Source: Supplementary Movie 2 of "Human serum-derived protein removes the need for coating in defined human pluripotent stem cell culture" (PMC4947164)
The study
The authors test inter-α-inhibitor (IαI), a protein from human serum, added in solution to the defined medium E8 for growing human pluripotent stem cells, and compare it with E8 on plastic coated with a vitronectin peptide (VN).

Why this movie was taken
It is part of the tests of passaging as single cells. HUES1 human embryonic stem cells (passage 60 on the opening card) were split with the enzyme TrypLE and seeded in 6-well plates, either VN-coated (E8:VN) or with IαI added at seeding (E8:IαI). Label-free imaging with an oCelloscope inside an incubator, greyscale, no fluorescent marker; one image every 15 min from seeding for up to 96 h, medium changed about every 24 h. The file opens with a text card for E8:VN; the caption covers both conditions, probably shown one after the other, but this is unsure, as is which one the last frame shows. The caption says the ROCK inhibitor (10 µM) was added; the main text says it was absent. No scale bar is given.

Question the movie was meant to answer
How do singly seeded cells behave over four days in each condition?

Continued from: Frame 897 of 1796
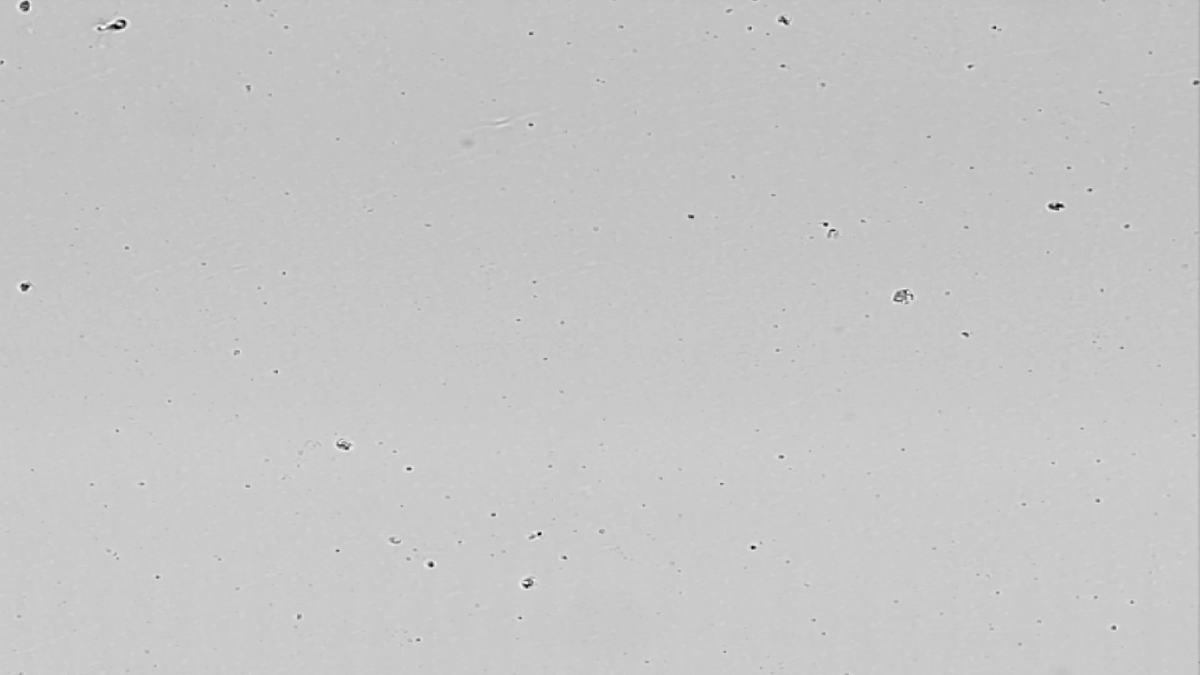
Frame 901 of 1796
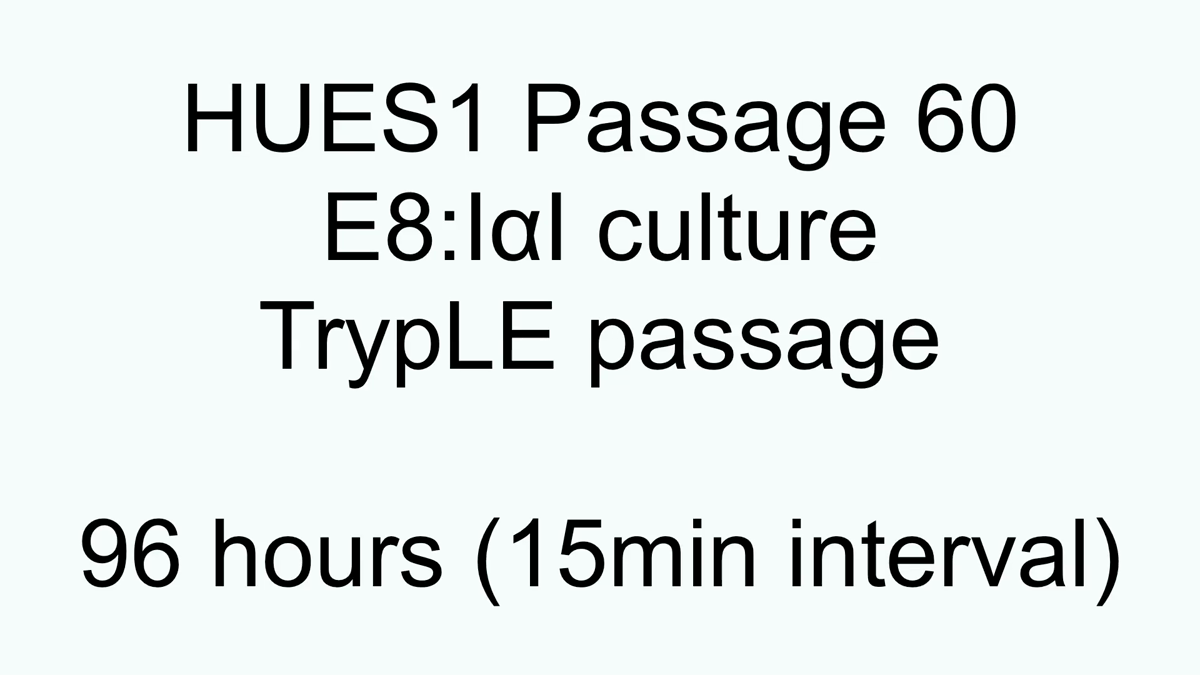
No HUES1 cells are visible, because the card announces a fresh experiment: passage-60 cells, split with TrypLE and followed for 96 h, now in E8:IαI. The earlier sudden emptying and replacement of cells therefore occurred within the vitronectin run, which rules out a change of condition and leaves a medium change or field shift. That run ended with only scattered remains in view.

These cells start with the same handicap, lost E-cadherin contacts and lost anchorage, but receive IαI in solution instead of a peptide coating. IαI consists of bikunin and two heavy chains joined by chondroitin sulfate. In mouse embryonic stem cells it has been reported to activate the kinase Yes and YAP/TEAD transcription; heavy chains can also bind vitronectin in other systems. It might therefore promote attachment, survival signalling or both.

Lasting lamellae, divisions with re-spreading daughters and compacting colonies would indicate rescue; renewed retraction and blebbing would not. The ROCK-inhibitor uncertainty still limits the comparison.

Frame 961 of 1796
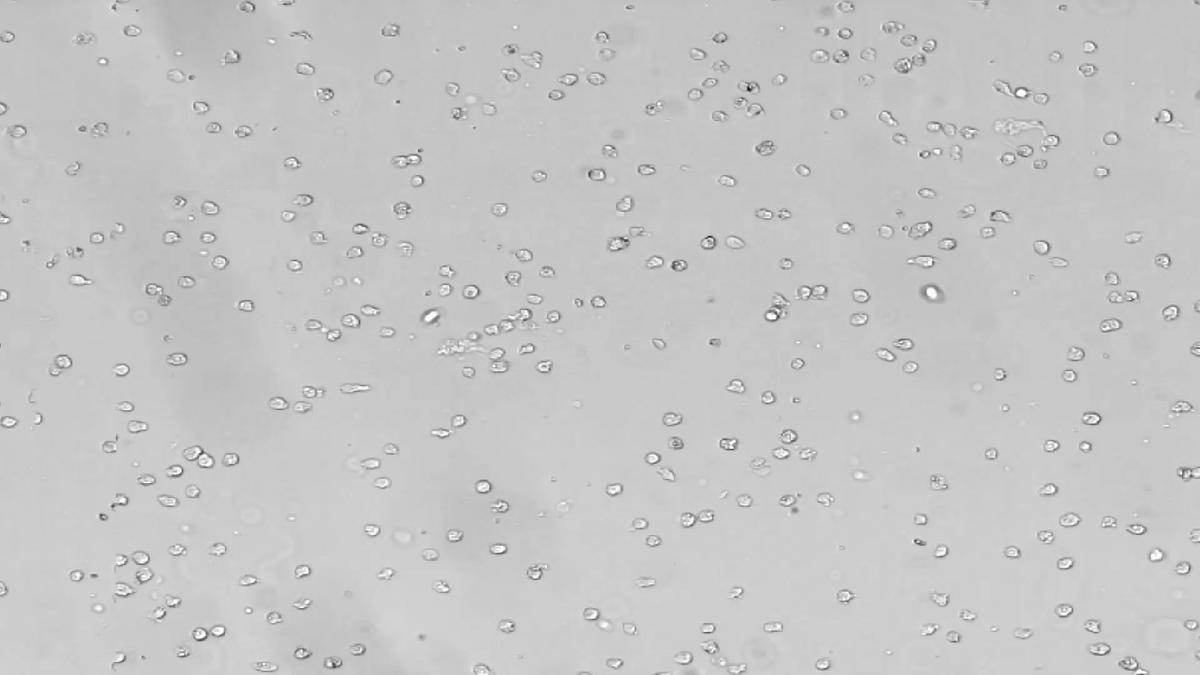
The HUES1 cells in soluble IαI begin as a dispersed population of mostly single cells that have settled on the plastic but not yet spread. Nearly all lie sharply in one plane as small round or oval bodies, with some pairs and short rows. A few blurred or very bright ones are probably still above the plastic. Without a peptide coating, firm grip presumably requires integrin ligands adsorbed from the medium or secreted by the cells, with IαI helping in a way these frames cannot reveal.

Some outlines are pointed or uneven and a few cells are elongated, but broad lamellae are absent, so early protrusion and ROCK-driven blebbing remain hard to separate. Dark, granular cells and pale, smeared patches with cells beside them suggest dissociation damage, perhaps lysed material trapping neighbours.

At a similar point, the vitronectin cells also looked mainly rounded or uneven. This start therefore shows no clear IαI advantage yet; what matters is whether attachment lasts.

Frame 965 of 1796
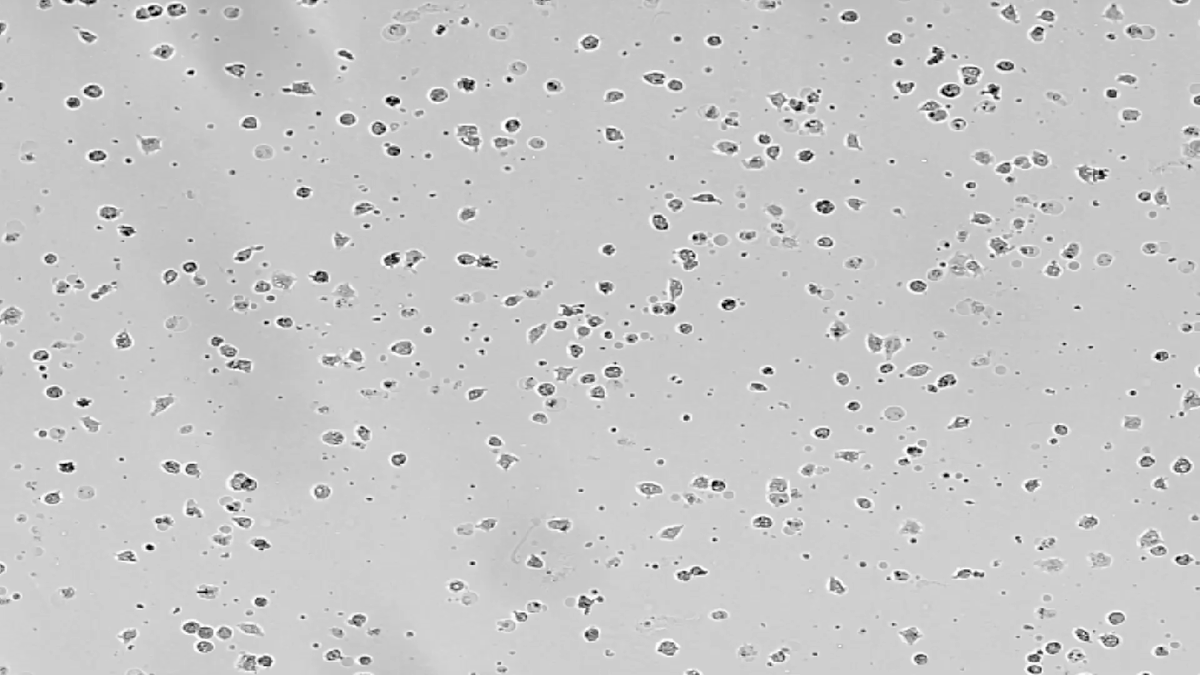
The HUES1 cells in soluble IαI now form a mixed population, some beginning to anchor and many apparently dying. Several cells have become triangular, angular or short-tailed, which suggests that integrin adhesions and actin protrusion are starting without a peptide coating, though none is broadly flat. IαI itself may help, or ligands adsorbed from the medium or secreted by the cells may provide the grip.

Alongside them are dark granular cells, pale ghosts with swollen bulges, and many tiny dark beads. These fit dissociation-induced blebbing, shed apoptotic bodies and, in the ghosts, failing membranes.

The switch came in a single step, with contrast and probably field or focus changing together, and little changed afterwards. Individual cells cannot be traced across it, and some of the debris may have been missed before. The vitronectin run had a similar early step, also with heavy death, so IαI has not visibly prevented early loss. The test remains whether the angular cells hold on.

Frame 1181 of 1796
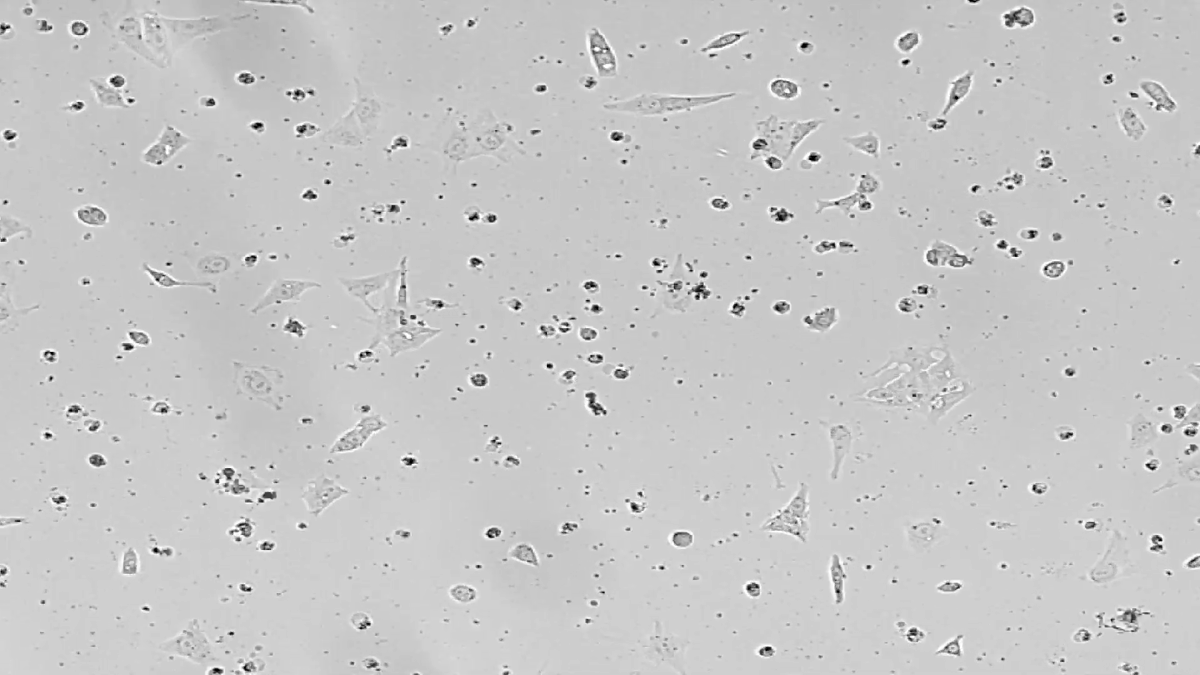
The HUES1 cells in soluble IαI are now establishing durable adhesion: a minority has survived, spread broadly and begun to rejoin neighbours, while many others still die. Angular cells first lengthened into spindles, then some flattened into wide, thin lamellae, implying that integrin grip and actin protrusion can outlast contractile recoil. Right of centre, touching angular cells became one elongated body, held that place, then opened into a flat patch of apparently several cells with gaps between them. E-cadherin contacts are probably returning there, but it is not yet a compact colony, and no division is clear.

Survival remains selective: one spindle beaded and shrank to a dark sphere. Retraction is not always the end, however. Below the central debris a well-spread cell pulled in its processes, became a dark sphere, turned lumpy, and within about two hours was paler and flattening again at the same spot. That could be recovery from a contractile episode, or a mitosis with blebbing at its end, since the daughters cannot be told apart.

At the matching point, the vitronectin culture had almost emptied. This is the first clear advantage for IαI, perhaps through better anchorage, Yes/YAP survival signalling or both. Flattening alone cannot show whether pluripotency is kept.

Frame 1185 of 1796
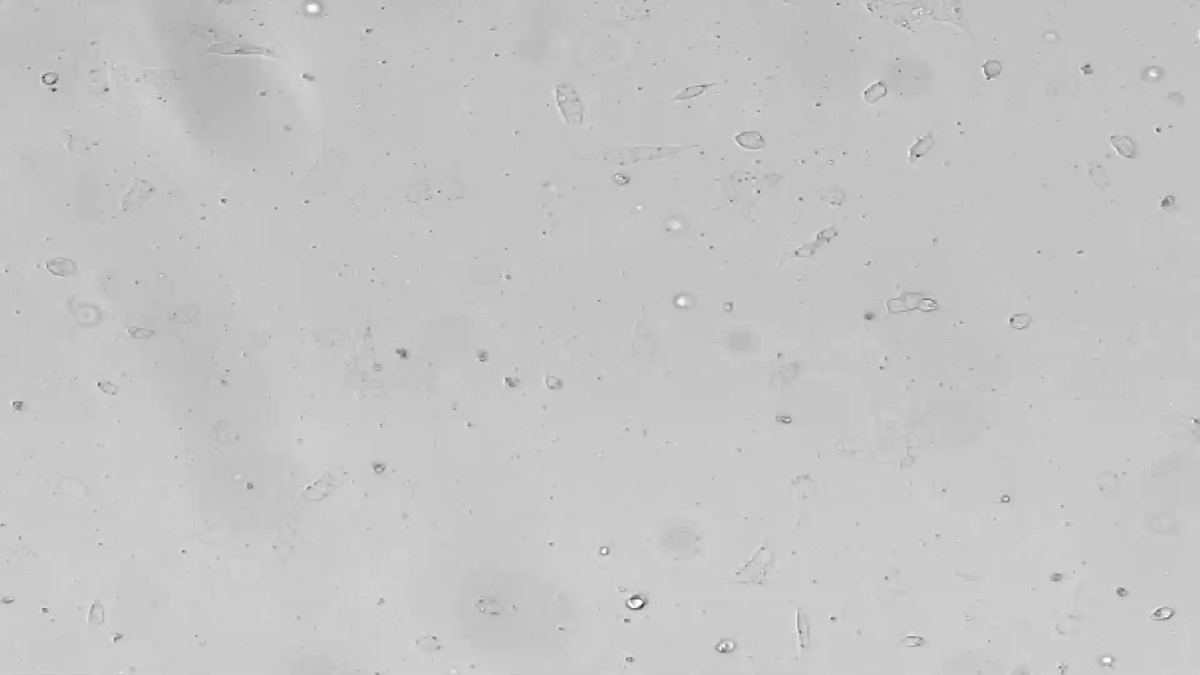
Fluid flow has just separated anchored from unanchored cells: most of the dark, dead bodies were swept away, while many of the HUES1 cells gripping the plastic stayed. Everything had been almost still until a single abrupt step, most likely a medium change. The spread or oval cells then reappear in the same arrangement, displaced together, so the plate moved and the cells did not crawl. Holding on through the wash is stronger evidence than shape alone that integrin adhesions form in soluble IαI. It also supports a flush plus field shift in the vitronectin run, where few anchored cells remained.

The tailed spindle cell now looks short and oval, perhaps because its process recoiled. However, lower contrast or changed focus makes thin lamellae nearly invisible, and the multicellular patch leaves only faint traces, so neither retraction nor loss can be concluded. Some blurred or bright round bodies are probably cells still suspended. The spread cells newly visible at the upper edge entered through the shift, not by growth.

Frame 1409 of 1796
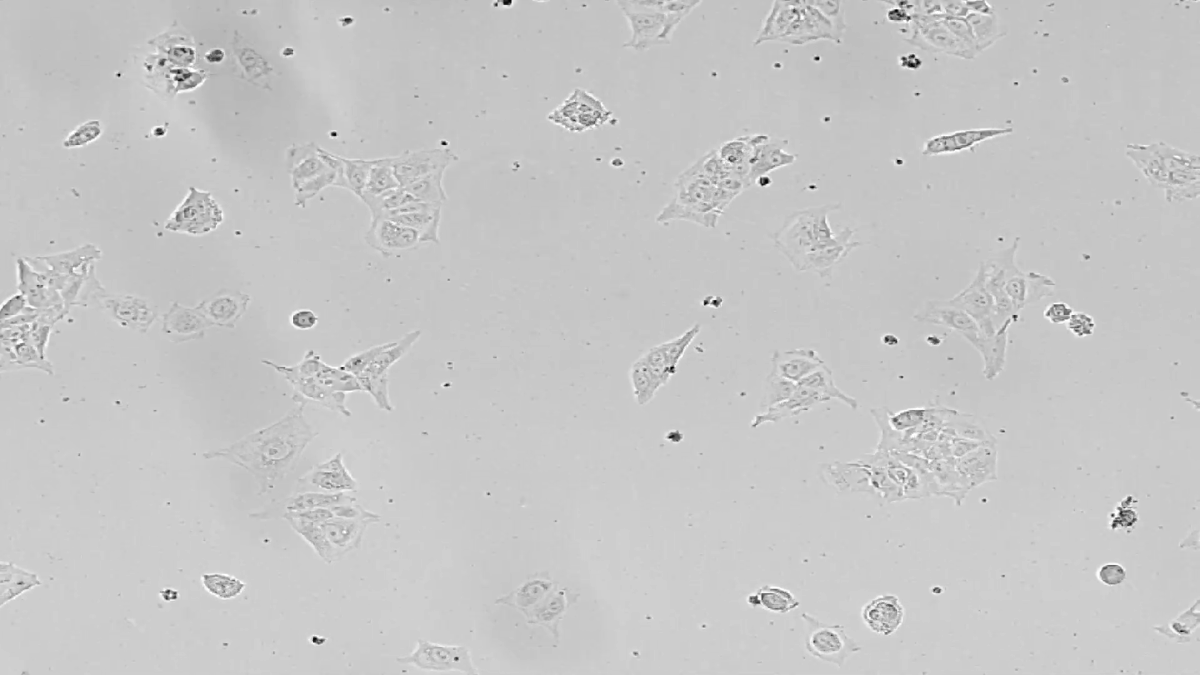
The survivors in soluble IαI have moved from merely holding on to rebuilding colonies. Thin, broad cells and the multicellular patch reappeared as contrast recovered, so its faintness after the wash was optical, not loss. The patch then held its place while gaining cells and now looks like a small sheet of about a dozen. Near the upper left, two neighbouring groups were linked by bridging cells and became one strip, so growth includes merging through crawling and reforming contacts, presumably E-cadherin junctions.

Division almost certainly contributes. One spread triangular cell rounded into a doublet or triplet of lobes at the same spot, became a compact cluster that slowly flattened, then rounded again into three or four lobes about 16 h after the first time and re-spread within an hour as a larger patch. Two brief rounding episodes at that spacing, each followed by flattening, fit successive mitoses one cell cycle apart and would be hard to explain by blebbing death. Some cells still fail or divide ambiguously, such as one that retracted into a sphere.

Loose debris dropped mostly near the end, fitting another medium change, while colonies stayed. The vitronectin cells were fragmenting at the comparable point, so IαI's advantage is now strong in these fields. Ragged edges suggest the colonies are still immature.

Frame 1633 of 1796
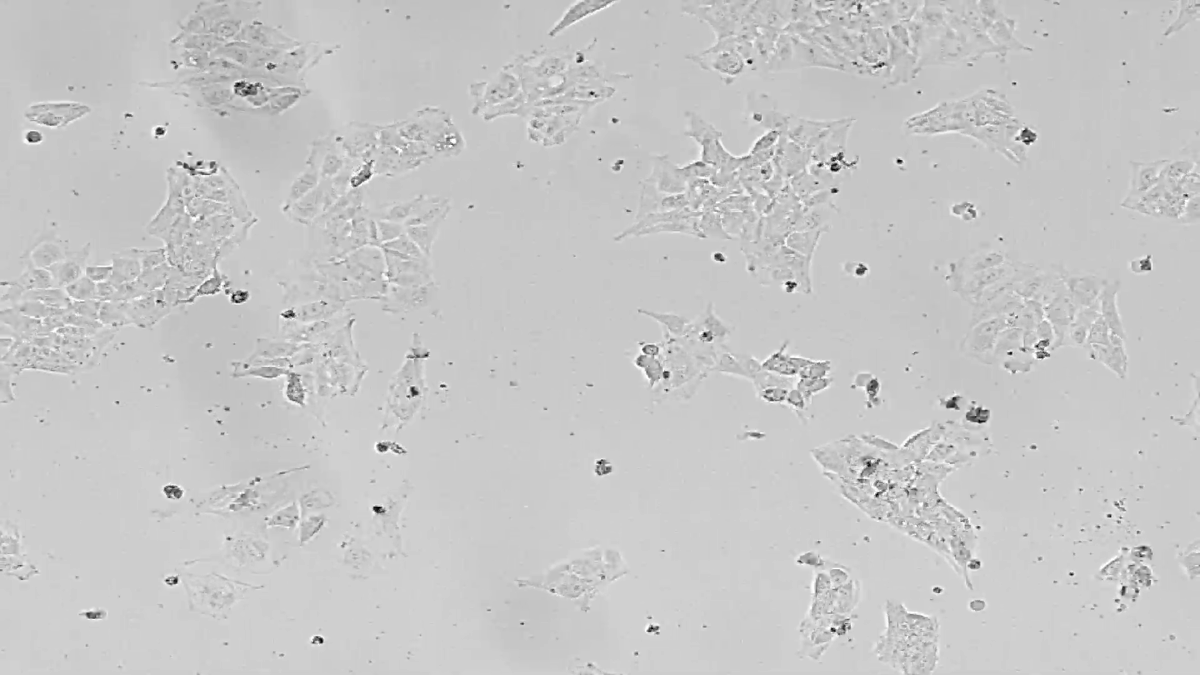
The HUES1 colonies in soluble IαI are now expanding and fusing, and their gain in cells is too large for recruitment of the few loose neighbours, so proliferation must contribute, although single divisions are hard to follow. A compact granular body near the left edge opened early into a small flat sheet, gained cells steadily, then bridged to the colony below it. The central upper sheet likewise absorbed a small neighbour. Cells in the left colony now look smaller and more tightly packed, which fits division plus strengthening E-cadherin junctions.

Some rounded bodies were viable reserves rather than failures. One low in the field stayed compact for over half the interval, then flattened, so I was too quick to read rounding as failure.

Death continues in parallel: dark bodies and bursts of granules appeared late beside and on colonies, and some central cells retracted with thickened edges. Remaining neighbours kept spreading, so colonies now tolerate losses that emptied the vitronectin field. Morphology alone cannot tell whether they remain pluripotent.

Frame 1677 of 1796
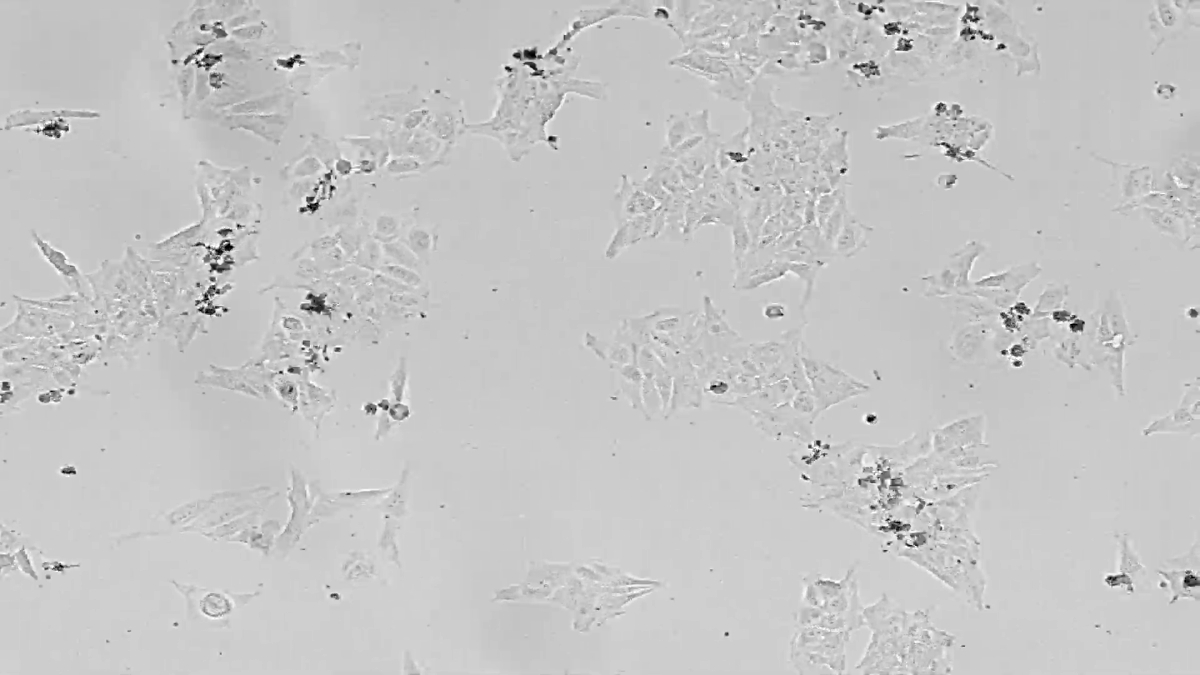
The IαI colonies keep spreading and joining, but a wave of cell death has broken out inside them. The thick-edged central HUES1 cells flattened early in the interval and fused with their neighbours into one sheet, so I was wrong to count that retraction among the failures. At about the same time, dark fragments were already building up at the left colony's inner margin and in the lower right colony. An abrupt wash, probably a medium change, then removed most loose bodies and nearly all the fragments at that margin, while the sheets held their places. The large sheet above now reaches the top colony.

Within about an hour of the wash, dark beaded clusters were growing again in place, at the left colony's inner margin and in the lower right colony, soon in the top colony too and, by about three hours, in the neighbouring strip. Cells at that margin had stretched and pulled apart beforehand. This fits apoptosis with fragmentation, not settling debris, because the medium was nearly clear. Human embryonic stem cells are known to be primed for apoptosis. Since dying had started at the same margin before the wash, the medium change cannot be its only trigger; handling stress or diluted factors may have widened it, and local contractile tearing or the end of a long interval without fresh medium may have started it. Most neighbours stay spread, so adhesion persists although survival is uneven.

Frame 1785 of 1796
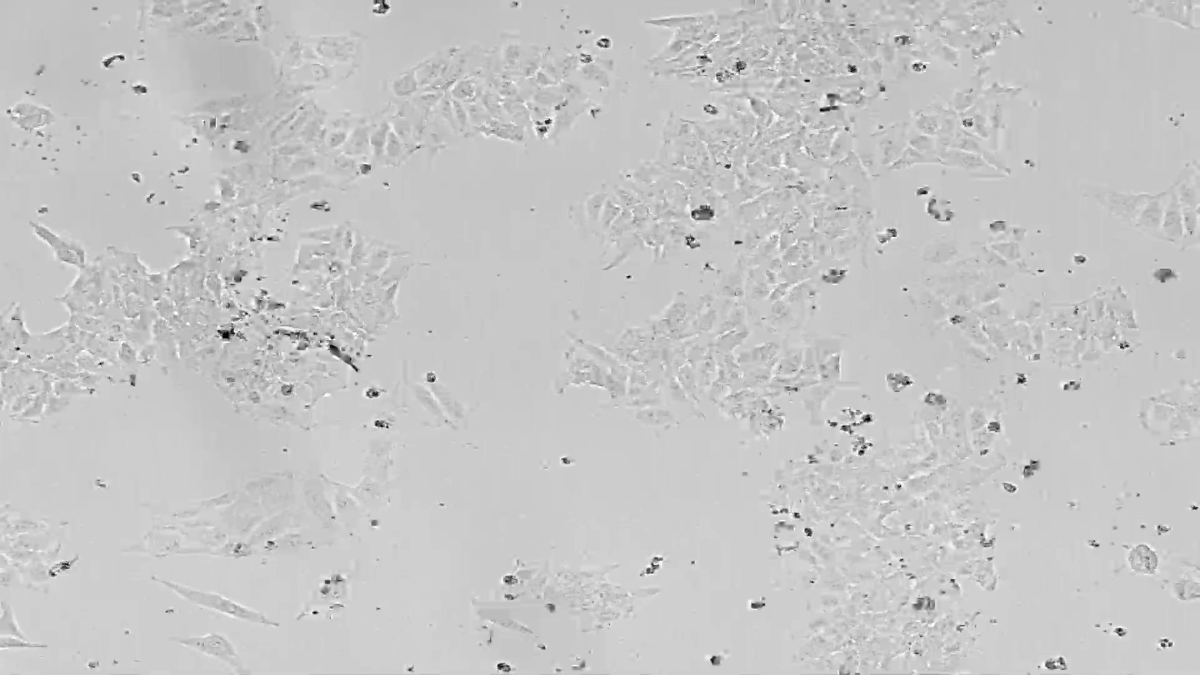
The IαI colonies have outlived the death wave and, near the end of four days, sheets of cells cover roughly half of this field. The dark apoptotic clusters broke into scattered granules early on, and neighbouring HUES1 cells then closed over many of those sites, so dying cells were probably extruded or shed, perhaps partly engulfed. The debris-laden groups on the right flattened into one patch, and the central and lower sheets gained cells and nearly joined into a continuous band. The left colony and adjoining strip largely fused, although dark streaks appeared late along their seam, probably new death or trapped debris. Broad bare gaps remain between the sheets, so the culture is not yet confluent.

Low on the left, a cell with a rounded centre became a sphere, then a doublet, then two spindle cells that stayed spread: the clearest division so far, completed within about three hours from rounding to re-spreading. Daughters re-spreading apart shows that substrate adhesion can be rebuilt without a colony around them.

These singly seeded cells rebuilt colonies where the vitronectin field emptied. Uncertain ROCK inhibition, single fields and no pluripotency marker still limit the conclusion.

